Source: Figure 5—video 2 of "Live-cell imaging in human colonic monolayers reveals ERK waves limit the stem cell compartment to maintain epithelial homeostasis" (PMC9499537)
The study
The authors grow patient-derived colon organoids as flat monolayers and use live reporters, drugs and inducible genes to ask how ERK and Wnt signalling relate to the arrangement of cells into densely packed clusters, called nodes, and less dense non-node regions.

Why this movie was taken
It is part of a test of genetic activation of the ERK pathway. The cells are GiLA1, a line from a human adenomatous polyp, carrying doxycycline-inducible GFP-tagged oncogenic KRAS G12V. Doxycycline (1 µg/ml) was added once a monolayer had formed but before nodes had formed (day 2 after seeding), and was present for 16 h before filming. Left panel (far red): H2B-iRFP670, marking nuclei. Right panel (green): GFP-KRAS G12V in the same field. Both are shown in grey. The printed clock runs from 0 to 22.3 h of imaging; about 70 distinct frames suggest roughly 20 min intervals. Scale bar 100 µm. A companion movie shows uninduced cells.

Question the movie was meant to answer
How are the cells of the monolayer arranged over time while KRAS G12V is induced, and do nodes form or not?

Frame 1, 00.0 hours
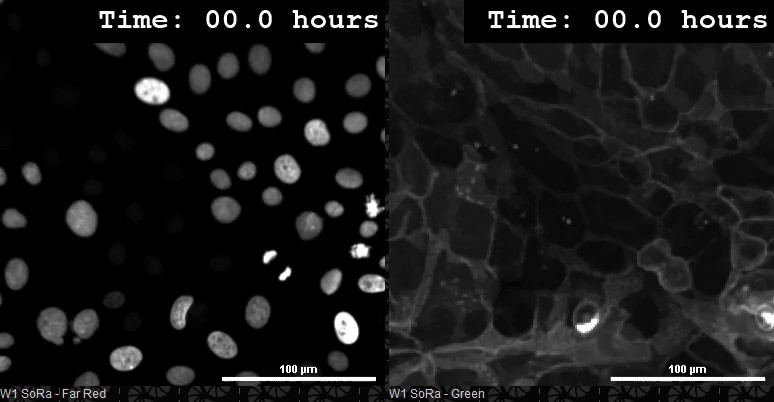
This is a single sheet of human adenoma cells, joined side by side as an epithelium. In such cultures, cells normally sort into tightly packed nodes separated by flatter, spread cells. KRAS is a membrane-anchored switch that drives RAF–MEK–ERK signalling when bound to GTP; the G12V mutation impairs GTP hydrolysis, holding it active. The experiment asks whether imposing this signal before nodes form changes how the cells arrange themselves. GFP reports the KRAS protein, not ERK activity: in mouse intestinal organoids, KRAS G12V raised ERK output in only some cell types (PMC6606648).

After 16 h of doxycycline, the cells already carry GFP-KRAS at their borders, tracing large polygonal and some elongated cells, with uneven levels between neighbours. Nuclei are mostly well separated and no compact node is evident. The apparent gaps between nuclei are not bare: membrane outlines continue across them and very faint nuclei lie there, so H2B expression is simply low in those cells.

The sheet is proliferating. One cell is in late division, its two condensed chromatin sets lying inside a dumbbell-shaped membrane outline, and two other cells near the edge have condensed, apparently mitotic chromatin. Elsewhere a nucleus is bent around a round body with a thin GFP rim and an intensely GFP-bright crescent. Faint H2B signal lies within that rim, so it is probably an engulfed cell, though an H2B-poor neighbour's nucleus beneath a vacuole could look the same.

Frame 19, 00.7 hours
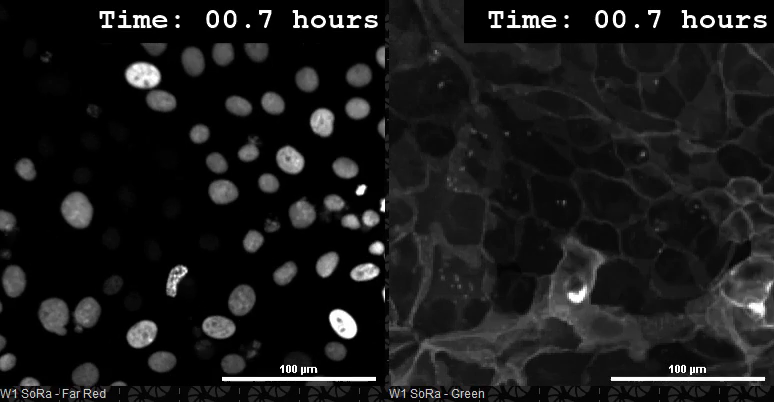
Three divisions move forward, confirming that the condensed chromatin near the edge was mitotic. The late-division cell finishes: its chromatin decondenses into two small round nuclei that end roughly 30 µm apart, about twice their starting separation. Its dumbbell-shaped outline also disappears as the daughters spread back into the sheet. One mitotic neighbour separates its chromosomes, and its daughter nuclei begin to reform. The other aligns them into a plate, then starts to split. Chromosome segregation and nuclear reformation therefore proceed while KRAS G12V is expressed.

The bent nucleus turns coarse and clumped while its GFP-rich cell body becomes more compact and sharply outlined. This is probably mitotic entry, though early death is possible. Faint granular H2B clusters appear beside several nuclei, perhaps fragments of dying cells.

Cells shift mainly upward, typically by about 7 µm and by up to about 15 µm among the upper-central ones, while upper-left cells move less and neighbours largely stay together. This suggests a cohesive but mobile sheet, with no node forming yet.

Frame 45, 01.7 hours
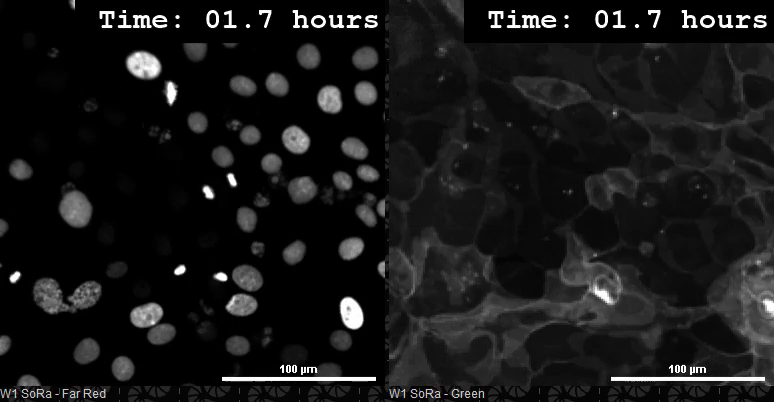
The sheet goes through a burst of mitoses. The cell with the bent nucleus was entering mitosis, not dying: its chromatin condenses, aligns into a plate and segregates into sets about 27 µm apart. Its outline is pinching in two, with the GFP-rich crescent staying beside one daughter, so this cargo is probably inherited unequally.

A neighbour goes from a smooth interphase nucleus to segregated chromosomes within an hour, its outline now notched by cytokinesis. Another keeps an elongated shape while its metaphase plate lies across its long axis, which should direct division along that axis. The edge divisions noted earlier have reformed interphase nuclei.

Two large, lobed nuclei become granular together and are linked by a chromatin strand. This suggests one multinucleate or multilobed cell entering prophase, perhaps after an earlier failed division.

Mitosis clearly proceeds with KRAS G12V present, though this movie alone cannot show that it is accelerated. Meanwhile central and right-hand cells flow about 7–13 µm upward past left-hand cells that hardly move. This is shear within the sheet, and it leaves non-dividing nuclei spaced, with no node.

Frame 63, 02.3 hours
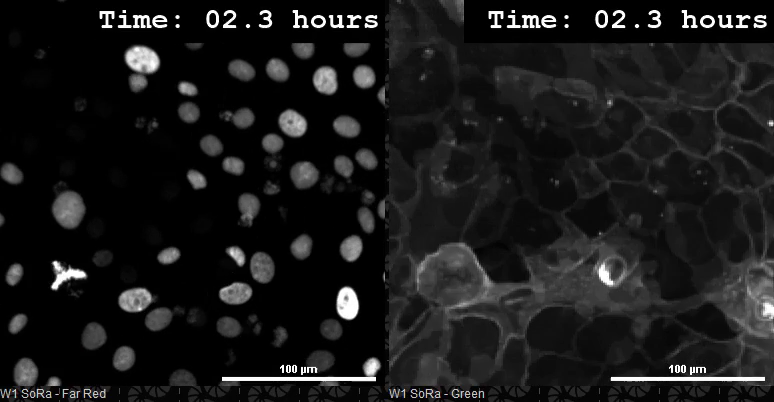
The large two-lobed cell has entered mitosis as a single unit: both chromatin masses condense within about 20 min into one irregular, branched figure with stray chromosome clumps. The cell rounds into a sharply bordered, GFP-bright body about 45 µm wide, the usual mitotic rounding driven by cortical tension and swelling. This supports one multinucleate or multilobed cell, probably polyploid. The roughly Y-shaped chromatin suggests a multipolar spindle with extra centrosomes, which risks missegregation, but no spindle is labelled and anaphase has not begun.

The ordinary divisions finish quickly. The elongated cell splits along its long axis, as its plate predicted, leaving daughters end to end. All three sister pairs decondense and move apart, reaching about 25–40 µm, so daughters spread into the sheet rather than staying packed. One re-forming nucleus is moulded into a crescent around the GFP-rich body, strengthening the case that one daughter inherited it.

GFP borders look crisper among the right-hand cells, perhaps from a small focus shift. No node is forming.

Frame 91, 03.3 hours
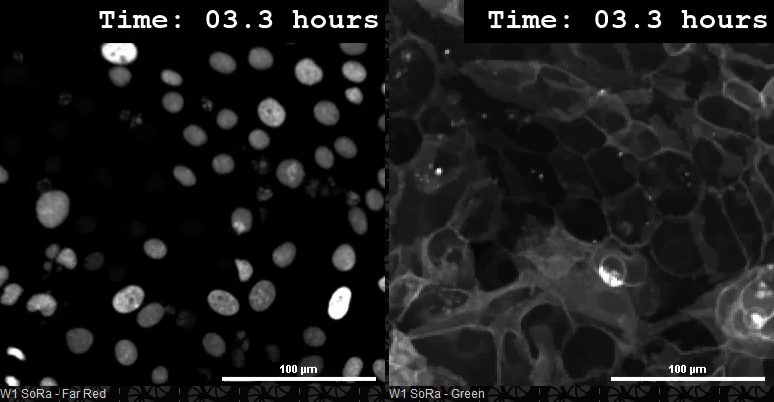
The large two-lobed cell divides three ways, supporting the suspected multipolar spindle. Within about 20 min its branched chromatin separates into at least three groups while its rounded body furrows into three lobes. By the end, the groups have decondensed into three clusters of lobed or fragmented nuclei as the lobes flatten back into the sheet. Scattered chromosomes probably formed separate envelopes, so these daughters are likely aneuploid. Whether abscission is complete cannot be seen.

Ordinary mitosis continues: a cell near the lower-left edge goes from granular prophase through a metaphase plate to segregated chromatin in about 40 min, rounding up at metaphase. A cell at the upper-right edge also passes through mitosis, leaving at least one small, reformed nucleus.

Beside the GFP-rich body, the KRAS-GFP-rich cell or cells spread a textured, ragged front up across low-GFP neighbours, probably an actin-driven lamella.

Upper cells travel up to about 15 µm together, while many lower ones move only about 5 µm. This unequal motion suggests collective flow within a cohesive sheet rather than stage drift. Nuclei remain spaced, with no node.

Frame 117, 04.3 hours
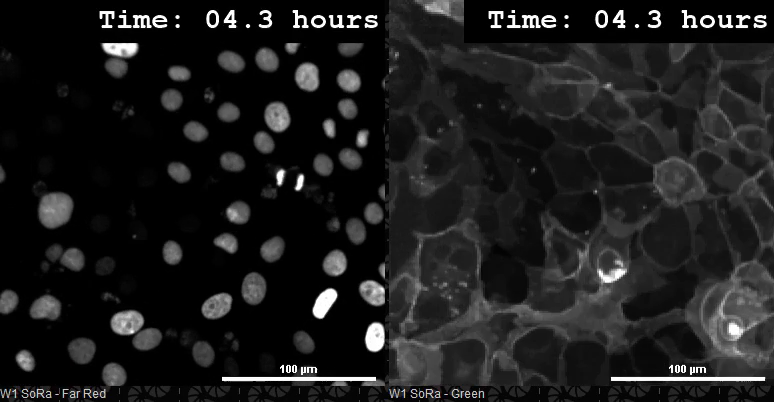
The sheet keeps renewing itself by mitosis. In the upper-right cells, one nucleus goes from interphase to condensed chromatin within about 20 min, is in anaphase by 4.0 h, and now has daughters about 22 µm apart with dimming, decondensing chromatin. A second cell, just below it, runs about 20 min behind: its nucleus turns granular, condenses, then splits into two sets about 14 µm apart. Its GFP-KRAS outline draws in to a compact, bright body about 30 µm wide, so it rounds within the sheet while neighbours stay attached.

After the three-way division, one lobe now has a broad, angular outline containing GFP puncta and more than one nuclear fragment, so this daughter has respread and survived so far, though it is probably aneuploid. The crescent nucleus stays pressed against the GFP-rich body. The ragged KRAS-GFP-rich front beside it withdraws into a small, angular outline by 4.3 h, so the protrusion was reversible.

Flow has shifted: lower-left cells slide up to about 15 µm downward while upper cells drift only slightly rightward, perhaps partly pushed by daughter respreading. This rearrangement still gathers no cells into a node.

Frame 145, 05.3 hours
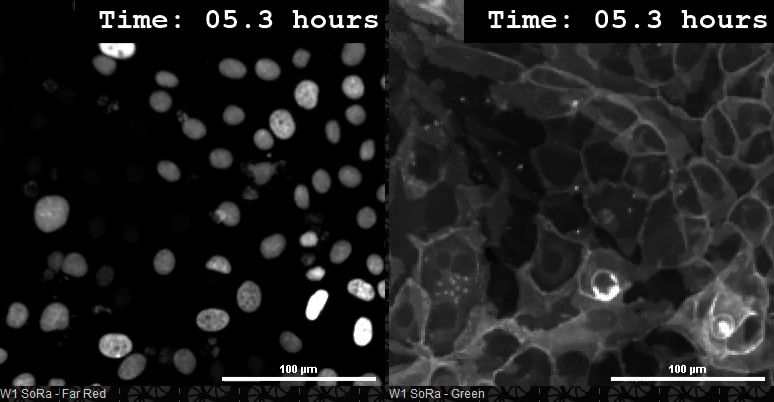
The sheet adds further divisions, and daughters still spread instead of packing. A right-hand cell goes from a smooth interphase nucleus to clumped, condensed chromatin by 4.7 h, a compact plate by 5.0 h, and two decondensing nuclei about 22 µm apart now, separated perpendicular to the plate as expected. The cell seen earlier in anaphase loses its rounded KRAS-GFP outline as its daughters settle back into the epithelium. They differ: one nucleus reforms as a smooth oval, the other as a dim, three-cornered shape among granular H2B fragments. Debris or vacuoles may be deforming it, though a damaged nucleus is possible.

The round body, about 18 µm across, already had a complete thin GFP rim; now bright GFP-KRAS material spreads from the basal crescent around most of that rim, with the flattened nucleus still capping it. Its faint internal H2B has almost faded while GFP stays intense, as expected if an engulfed cell is being degraded, though the dim signal makes this only probable.

Right-edge cells shift inward by up to about 8 µm and lower ones slide downward by up to about 15 µm, without forming a node.

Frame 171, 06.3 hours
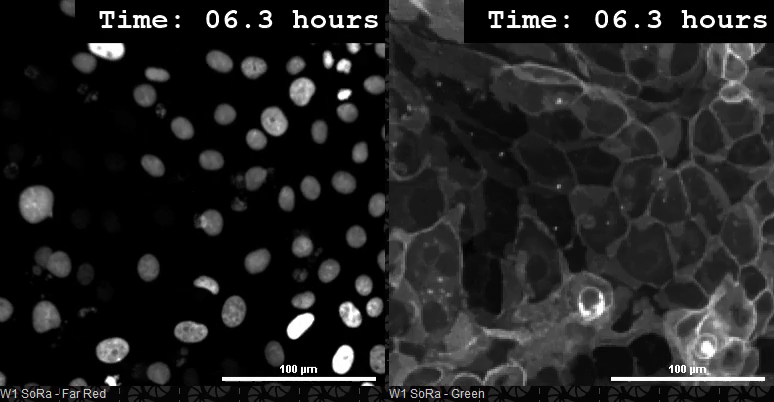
The sheet keeps dividing, and two adjoining cells in its upper-right part now go through mitosis almost in step. Smooth interphase nuclei at 5.3 h become clumped chromatin, then metaphase plates inside rounded, KRAS-GFP-bright outlines by 6.0 h. By 6.3 h each has split perpendicular to its plate, leaving sets about 17–19 µm apart. They may be synchronised sisters, but their lineage is not visible. At the lower edge, another nucleus turns granular and then condenses.

The earlier right-hand daughters decondense and part from about 22 to 35 µm, again spreading rather than packing. The three-cornered nucleus relaxes toward an oval, which favours temporary deformation over irreversible damage. The nucleus capping the GFP ring thins into a curved crescent, probably pressed by the vacuole or engulfed body.

Most cells drift leftward by about 10 µm, but those at lower right travel about 20 µm, also downward. Because this exceeds and diverges from the common shift, it is not all stage drift. Cells are not converging into a node.

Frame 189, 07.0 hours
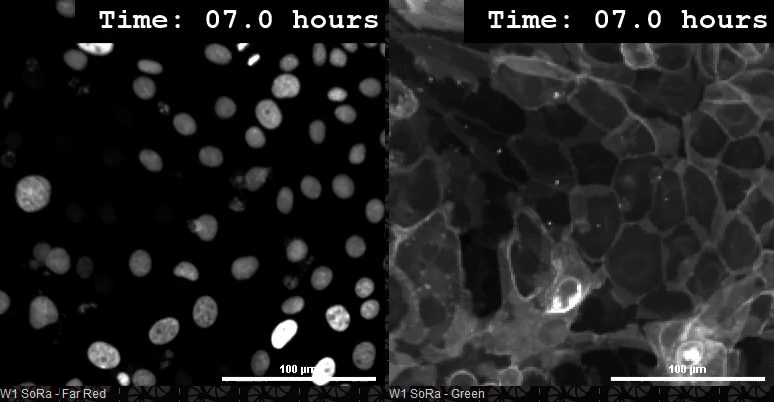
The sheet keeps cycling while its lower cells slide past almost stationary upper ones. At the top edge, a cell that was in interphase or early prophase at 6.3 h carries an irregular metaphase plate by 6.7 h. By 7.0 h it is in anaphase, with sister chromatin about 11 µm apart inside a rounded, KRAS-GFP-rich outline. The two nearly synchronous divisions have finished, and their daughters show dim, decondensed nuclei. At the left, a nucleus about 22 µm wide becomes coarser and rounder, possibly entering prophase; its size hints at polyploidy.

Nuclei in the lower middle move left by about 17–19 µm, against only 2–4 µm for those above. The GFP ring travels with this flow and deforms from round to an angular oval, so it is pliable, as expected of a vacuole or engulfed body. Its capping nucleus thickens from crescent to bean shape, suggesting the pressure eases. Some lower cells come closer together, but their nuclei remain well spaced and no node forms.

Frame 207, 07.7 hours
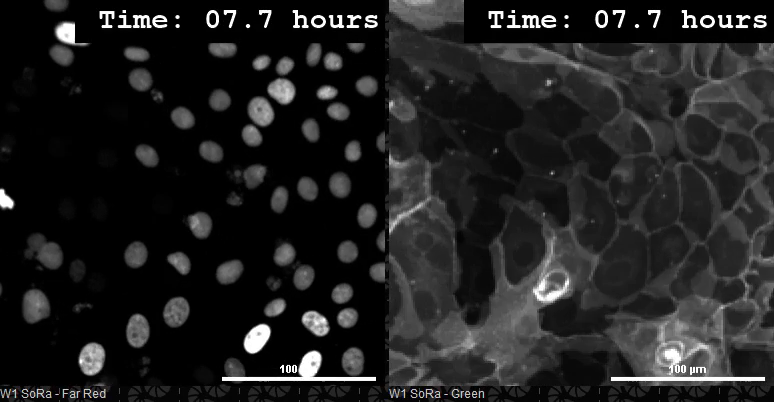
The large left-hand cell enters mitosis, confirming that its coarsening, rounding nucleus was in prophase. By 7.3 h its roughly 22 µm nucleus has become a compact, ragged mass of condensed chromatin, displaced about 15 µm toward the field edge while nearby nuclei shift only about 5 µm. Chromosome gathering as the cell rounds could explain this. Nearby KRAS-GFP borders also brighten, but the field edge cuts off the figure, so a bipolar plate cannot be told from a multipolar one. At the top edge, the anaphase cell completes division: its visible daughter nucleus decondenses as the rounded outline fades.

The sheet continues to shear. Several lower nuclei travel about 14–18 µm leftward, those just above about 8 µm, and central upper ones under 5 µm, as expected of attached cells dragging on one another. The GFP ring changes shape within 20 min, and its capping nucleus turns and becomes wedge-shaped, supporting a pliable body pressing on it. Lower cells move largely in parallel without converging, so no node forms.

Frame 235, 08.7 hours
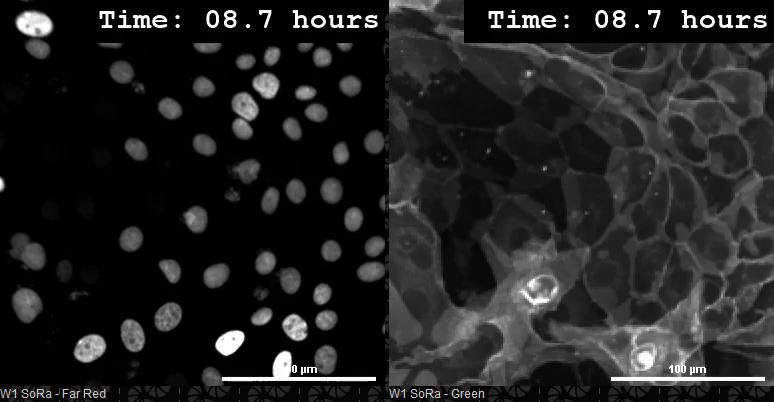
No further cell in view enters mitosis this hour, while collective movement continues. The large left-hand cell keeps condensed chromatin until 8.3 h, at least an hour in all, then leaves the field. By 8.7 h a smoother, decondensed nucleus enters the same edge about 15 µm higher; it may be a daughter or a neighbour, so whether this cell divides in two or more remains unknown. The coarse, furrowed nucleus at lower right keeps its texture throughout without condensing, which suggests a folded interphase nucleus rather than prophase.

Upper cells, nearly still before, now move as well. They travel about 10–13 µm left and upward, and the large nucleus at the upper-left edge goes over 20 µm, while cells in the middle manage only 6–8 µm. At lower right, two H2B-rich nuclei and a GFP-bright body between them move together about 15–18 µm, and one nucleus turns. They may belong to one binucleate cell or to adjoining sisters.

The KRAS-GFP-rich cell holding the ring swaps a narrow arm for a broad, ragged front, probably an actin-driven lamella that ERK or PI3K signalling could favour. Cells stay spread, with no node.

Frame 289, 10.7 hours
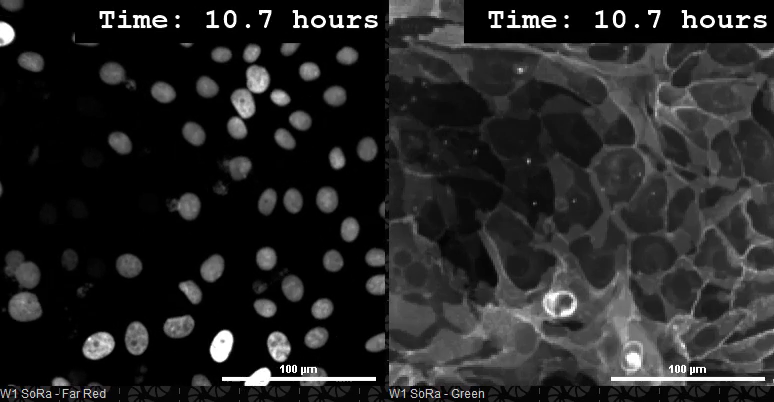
The sheet now stretches more than it divides, with a single visible mitosis. At the top edge, an interphase nucleus gives way by 9.3 h to condensed chromatin inside a rounded, KRAS-GFP-bright outline, which looks two-lobed by 10.0 h, so this cell probably divides, although the field edge hides most of it. Nuclei at upper left drift about 10 µm left and up while some below slide 15–19 µm downward, so two nuclei flanking the H2B-poor area separate from about 58 to 80 µm. Cells between them probably flatten and spread, the opposite of node compaction.

The KRAS-GFP-rich cell with the ring withdraws its ragged front into narrow arms between low-GFP neighbours. Its ring flattens along one side at 9.0–9.3 h without closing, then re-rounds by 10 h around a persistent GFP-bright lump, so it is pliable and encloses both lumen and solid material. As it moves toward a second nucleus below, that nucleus flattens on the facing side, suggesting mechanical compression.

At upper right, KRAS-GFP-rich cells form broad, angular bands between rounder, low-GFP cells, probably protruding or overlapping; a focal shift may contribute. Nuclei remain spaced.

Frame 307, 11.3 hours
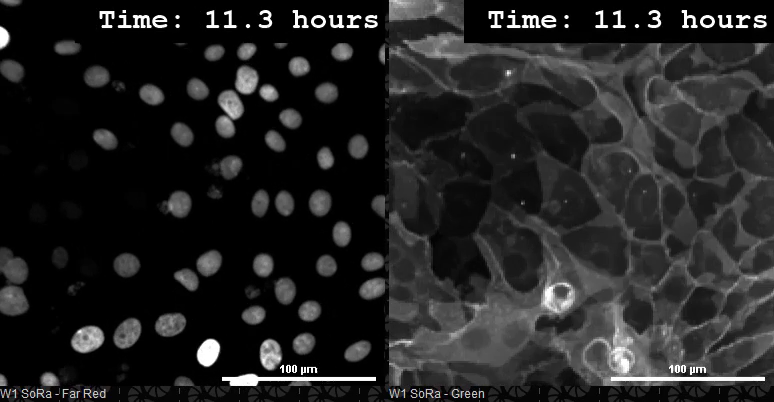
The ring-bearing, KRAS-GFP-rich cell appears to reverse course. It spreads into a broad fan between the low-GFP cells above, and its nucleus follows by about 8–9 µm upward, while the ring moves only about 4–5 µm. As the ring backs away, the nucleus below recovers from a flattened shape to a smooth oval within 40 min, supporting the idea of reversible compression.

At the lower edge, a close-fitting GFP contour appears around the very H2B-bright nucleus by 11.0 h and persists, beside a second GFP-rich ring that widens around its bright core. This could be membrane folded around the nucleus, vacuole growth or one cell enclosed by another; a focus change could also expose it.

Lower-left cells switch from downward to upward-left motion, while lower-right ones still move down-left, so the flow is not persistent. No chromatin condenses in these 40 min, too short a gap to mean arrest. Nuclei remain spaced, with no node.

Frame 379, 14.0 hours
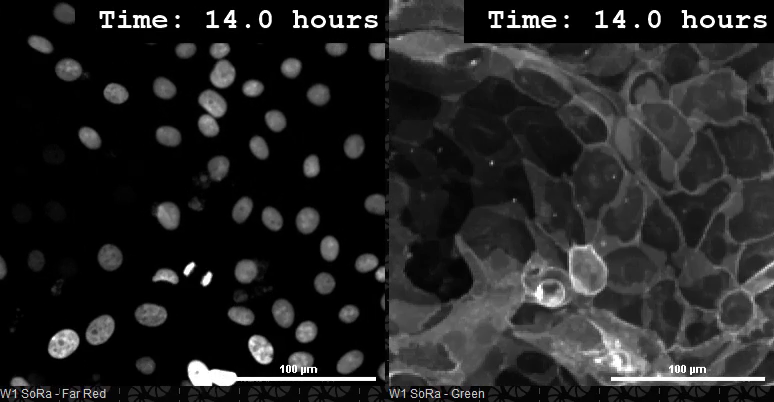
Mitosis resumes after a local gap of about 2.5 h, so that gap was not a lasting arrest under KRAS G12V. A right-edge cell has condensed chromatin and a KRAS-GFP-bright outline by 12.3 h, rounds up with a plate at 12.7 h, then splits into two chromatin sets and a pinched outline by 13.0 h. Beside the ring-bearing cell, a smooth nucleus turns granular at 13.3 h and is now in anaphase, its chromatin sets about 12 µm apart.

That dividing cell has rounded up, and the ring-bearing cell now forms a separate compact body whose nucleus is again pressed into a crescent. The broad GFP-rich fan noted earlier therefore probably included both cells; nuclei sharing cytoplasm would usually enter mitosis together.

At the lower edge, the GFP contour around the H2B-bright nucleus breaks up after 13.0 h into ragged folds within a broad, spread cell, but the ring around the bright core beside it persists. Two H2B-bright nuclei come into contact there. This is local pairing: elsewhere nuclei drift leftward or down-left, remain spaced and form no node.

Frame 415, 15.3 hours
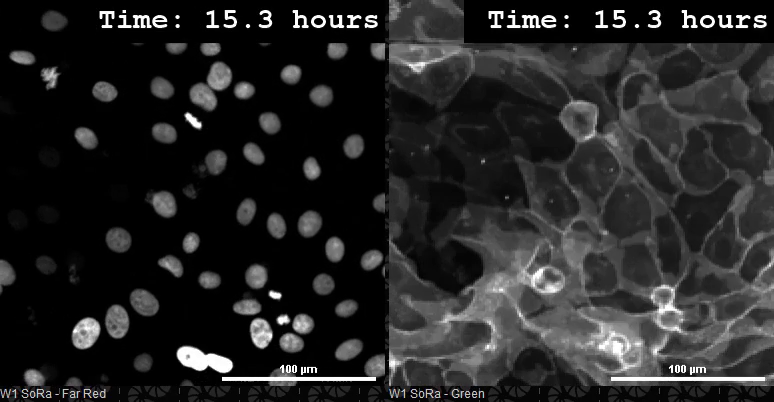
Mitosis now picks up, with three new divisions starting within about an hour, so cells are still cycling with KRAS G12V present. The anaphase cell beside the ring finishes first: its daughter nuclei decondense and move from about 13 to 27 µm apart, respreading rather than packing.

At lower right, an interphase nucleus condenses by 14.7 h, forms a plate at 15.0 h and separates perpendicular to it. Its sister chromatin sets lie about 18 µm apart, in two round, KRAS-GFP-bright bodies joined where cytokinesis has pinched the cell. An upper cell reaches metaphase inside a rounded outline, while one at upper left condenses within 20 min.

The ring-bearing cell appears to spread again, and its crescent nucleus becomes a wedge, consistent with eased pressure. The ring itself persists.

Flow reverses at lower left: nuclei there move up to about 16 µm rightward and upward while upper-left ones go left. The two H2B-bright nuclei stay in contact, but no node forms.

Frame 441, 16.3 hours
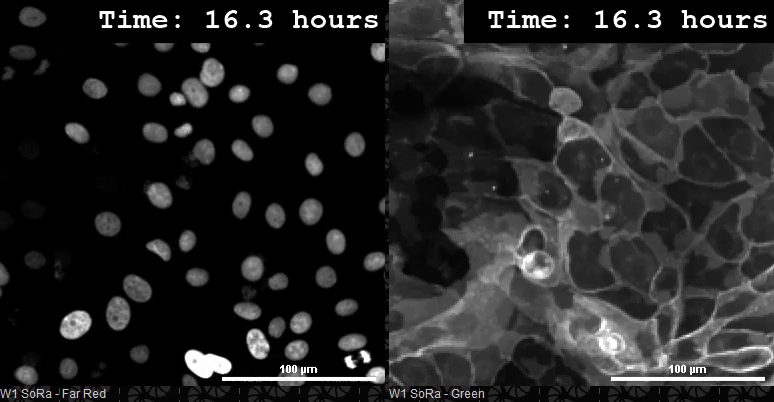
The sheet completes the three divisions already under way and starts a fourth, so cells keep passing through mitosis with KRAS G12V present. The upper metaphase cell splits by 15.7 h and its daughters, now about 20 µm apart, have partly respread: one is still a rounded, GFP-bright body while the other is wedging between neighbours. The upper-left cell holds its plate at 15.7–16.0 h, then separates perpendicular to it. The earlier lower-right sisters part from about 18 to 30 µm as their round outlines flatten into the sheet. Near the lower-right edge, a coarse nucleus condenses by 16.0 h and enters anaphase inside a still-elongated outline, apparently dividing along its long axis.

Beside the persistent GFP ring, a second loop enlarges around a dark, nucleus-free space, perhaps another vacuole or an enfolded neighbouring process.

Left-hand nuclei travel about 9–12 µm, mostly upward and left, while upper-right ones barely move. The two H2B-bright nuclei press closer, but this remains local pairing, without a node.

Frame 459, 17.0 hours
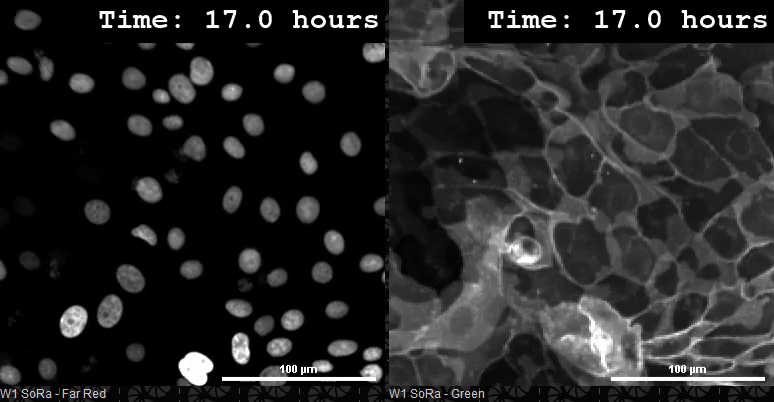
The sheet finishes its current divisions, with no new condensed chromatin in view. Near the lower-right edge, the anaphase cell divides end to end as its elongated shape predicted: its chromatin reforms into small nuclei that part to about 32 µm. The upper daughters lose their rounded, KRAS-GFP-bright outlines and respread, yet their nuclei stay about 18–20 µm apart, so flattening need not drive sisters farther apart.

At the lower edge, the KRAS-GFP-rich cell forms a bright, ragged ridge by 17.0 h, probably folded membrane, which runs across its ring and obscures it; the ring's outline and bright core remain traceable, so it has not clearly collapsed. The coarse nucleus beside the ridge narrows into an upright bar, suggesting sideways compression. The two very H2B-bright nuclei now partly overlap, as expected if one slides over the other.

Left-hand nuclei move about 9–10 µm left and upward and lower-right ones about 12 µm left, while right-hand ones barely move. Apart from that overlapping pair, nuclei remain spaced, without a node.

